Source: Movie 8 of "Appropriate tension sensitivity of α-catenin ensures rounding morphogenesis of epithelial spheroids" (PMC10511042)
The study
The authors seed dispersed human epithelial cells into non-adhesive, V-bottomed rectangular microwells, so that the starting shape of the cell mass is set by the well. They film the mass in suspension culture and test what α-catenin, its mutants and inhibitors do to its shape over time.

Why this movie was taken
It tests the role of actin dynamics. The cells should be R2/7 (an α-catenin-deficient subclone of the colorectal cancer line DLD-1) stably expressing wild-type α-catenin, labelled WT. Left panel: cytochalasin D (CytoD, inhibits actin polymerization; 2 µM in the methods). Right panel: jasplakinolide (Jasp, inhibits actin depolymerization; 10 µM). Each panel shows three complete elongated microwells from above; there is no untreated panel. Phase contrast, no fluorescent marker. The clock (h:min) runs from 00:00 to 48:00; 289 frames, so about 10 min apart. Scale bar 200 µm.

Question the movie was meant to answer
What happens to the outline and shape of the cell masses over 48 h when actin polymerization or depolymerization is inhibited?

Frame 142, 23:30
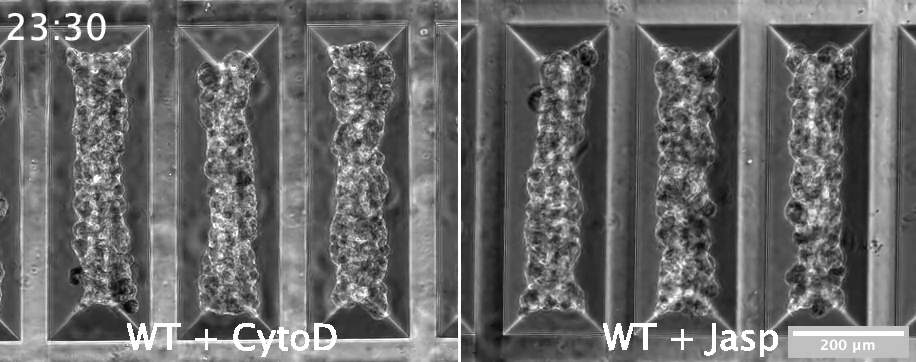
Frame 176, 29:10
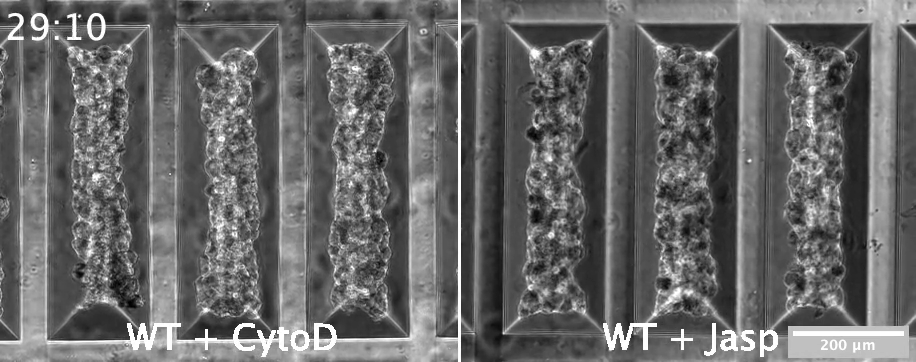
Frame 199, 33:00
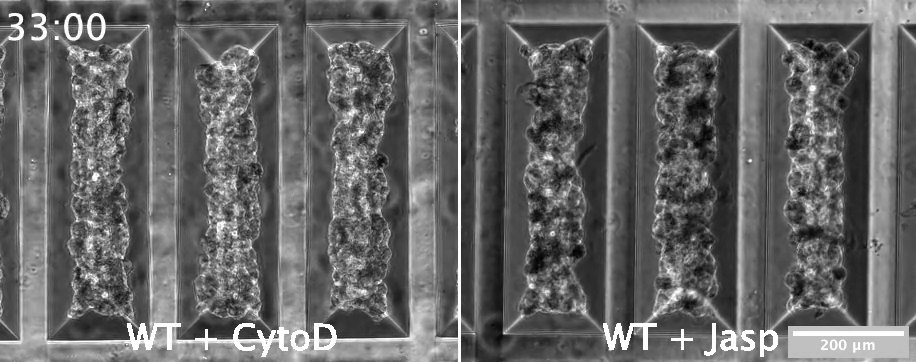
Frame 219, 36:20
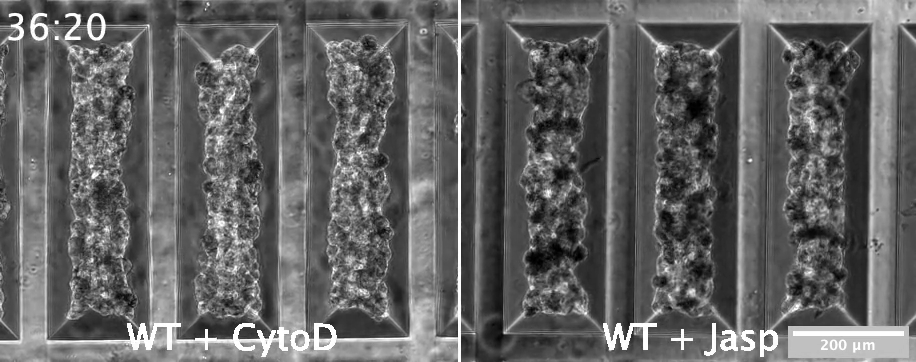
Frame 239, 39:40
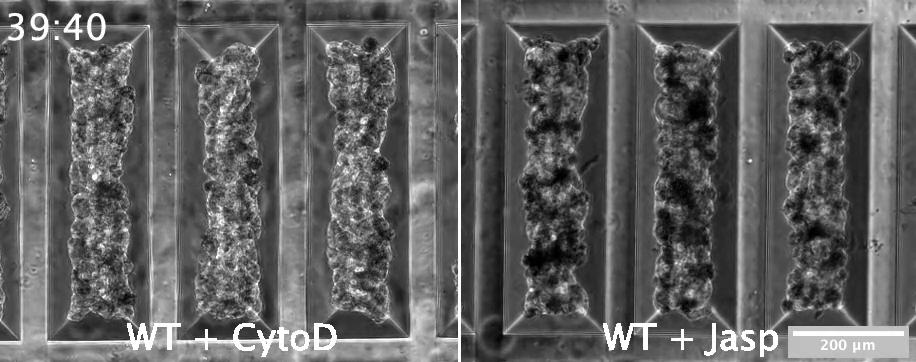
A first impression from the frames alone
Protruding flank cells seem to follow one sequence: darken and round, stay dark for about 6 h, then turn into pale, thin-outlined bodies. Seen: the upper flank cell or cluster stands out dark from about 21:30, stays dark to about 27:20, and is replaced by pale, thin-outlined bodies by 28:10-29:10. A flank cell much lower on the opposite side darkens by about 30:30, stays dark to about 35:30, and by 37:00-38:20 is a pale, rounded, grainy body still attached. The notes treat these as separate events; together they suggest a repeated course of similar duration. Inference: the dark state is a stage of dying (condensed, then permeabilised or vacuolated) rather than simple dense packing, at least at the margin. Only two cases are clear, so a common duration is tentative.

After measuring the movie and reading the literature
Edge cells darken, then pale, without clock
In rods of cells treated with an actin-freezing drug, some edge cells turn dark for hours and three of the eight followed ended as pale attached bodies, which may be ordinary cell death, but the time spent dark varied from about 4 to 16 hours and death itself was not tested.

With actin frozen by jasplakinolide, the cell rods keep their shape and single flank cells turn conspicuously dark. The first reader proposed one course for them: darken and round, about 6 h dark, then a pale thin-walled body, read as stages of dying. No death or membrane marker exists here, so dying cannot be tested. What can be tested is the sequence and its timing.

The sequence exists but is not general. Of eight flank cells I picked from the kymographs, three go dark and then become a pale, thin-outlined body still attached. The low right-hand cell is the best: dark 6-7 h, fading over frames 219-228 into a grainy body. The upper left-hand one is a crescent on a bulge; it vanishes in one interval, 165-166, exactly when the rod slips (neighbour shift 1.32 px against a median of 0.11). That end is more likely mechanical or optical. Of the remaining four, one loses its darkness leaving no clear body, two stay partly dark, and one gives way to a smooth margin.

There is no clock. The five cells with both ends measured are dark for 4.2, 6.5, 6.8, 11.3 and 15.8 h (with one end time corrected by eye).

Three cells lose darkness in a single 10-min interval (+22 to +30 grey levels) while their neighbours do not move unusually. This resembles the steep mass loss at membrane rupture known from quantitative phase imaging (PMC6994697), but shedding would also do it where no body remains. Against rupture, four of five measured Jasp cells return near their pre-dark grey level, and two cells with the full course were thin-outlined before darkening as well. Grey level in a thick mass is a poor proxy for dry mass, so this weakens the death reading without replacing it.

Dark flank cells are not confined to jasplakinolide: one untreated wild-type cell in Movie 4 is dark for about 9 h and vanishes in one frame, and one cytochalasin D cell darkens for 7.8 h and fades slowly. Frequencies were not compared, and Movies 5, 7 and 9 were seen too sparsely to count.

The paper reports only that rounding stops; Fig. S5 shows the dark rod without comment. Ordinary death of some margin cells remains my best guess, about even odds. A decisive test is SYTOX and a caspase reporter with a membrane label, scoring every dark flank cell with and without drug for ghost, shedding or recovery.

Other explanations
1. Mechanical or optical change (tilt, overlap, edge refraction): about 0.65 for Case 1, since its loss coincides with the rod slip. About 0.2 for Case 2, whose neighbours move only 0.4 px at 225 although that is rank 1 of 31, and whose fade spans several frames.
2. Fixed death course of about 6 h: about 0.03. Durations 4.2-15.8 h, others longer.
3. Jasplakinolide-specific: about 0.15. Against: one untreated WT cell and one CytoD cell show dark episodes. Rates were not compared.
4. Cell shed or moved out of view: about 0.25 for one-frame losses; likely for rod 2 y285 (no body) and the WT cell.
5. Living dense or swollen cell that recovers: about 0.2, raised because of y210's smooth margin and the return of grey level.
6. Focus, stage or display artefact: below 0.03.

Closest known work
Nearest: PMC6994697 (opened in passages): quantitative phase imaging with caspase and PI of single dying prostate-line cells; dense or blebbing cells, then membrane rupture as a steep mass loss. Same: dense, then abrupt loss. Differs: adherent single cells, other drugs, calibrated phase. Left as new: only a description of 3 such courses at the edge of jasplakinolide-treated aggregates, without a death marker.
PMC13577338 (opened): darkness correlates with necrosis stains in HT-29 spheroids; no single-cell course.
PMC3511387 (opened): jasplakinolide enhances apoptosis after VEGF deprivation in endothelial progenitors; 2D, nanomolar.
PMC6409940 (abstract only): jasplakinolides inhibit growth of lymphoma cells.

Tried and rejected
Common 6-h duration: rejected. Global focus or stage jump at the switches: rejected. My earlier statement that no dark cell regained a smooth margin was wrong: y210 did. My earlier use of pale-before-dark against Case 1 alone was uneven, since Case 2 and y268 share it. Automatic flank detector merged neighbours and caught walls and a fibre, so not used for durations. Fixed thresholds failed on dim right-hand margins. Half-depth output for y137, y103 and rod 3 left y146 was not used because darkness was partial or cells overlapped. Two losses near frame 225 in different wells: no global event. Sparse sheets of Movie 5 and 7 panels could not test the sequence.

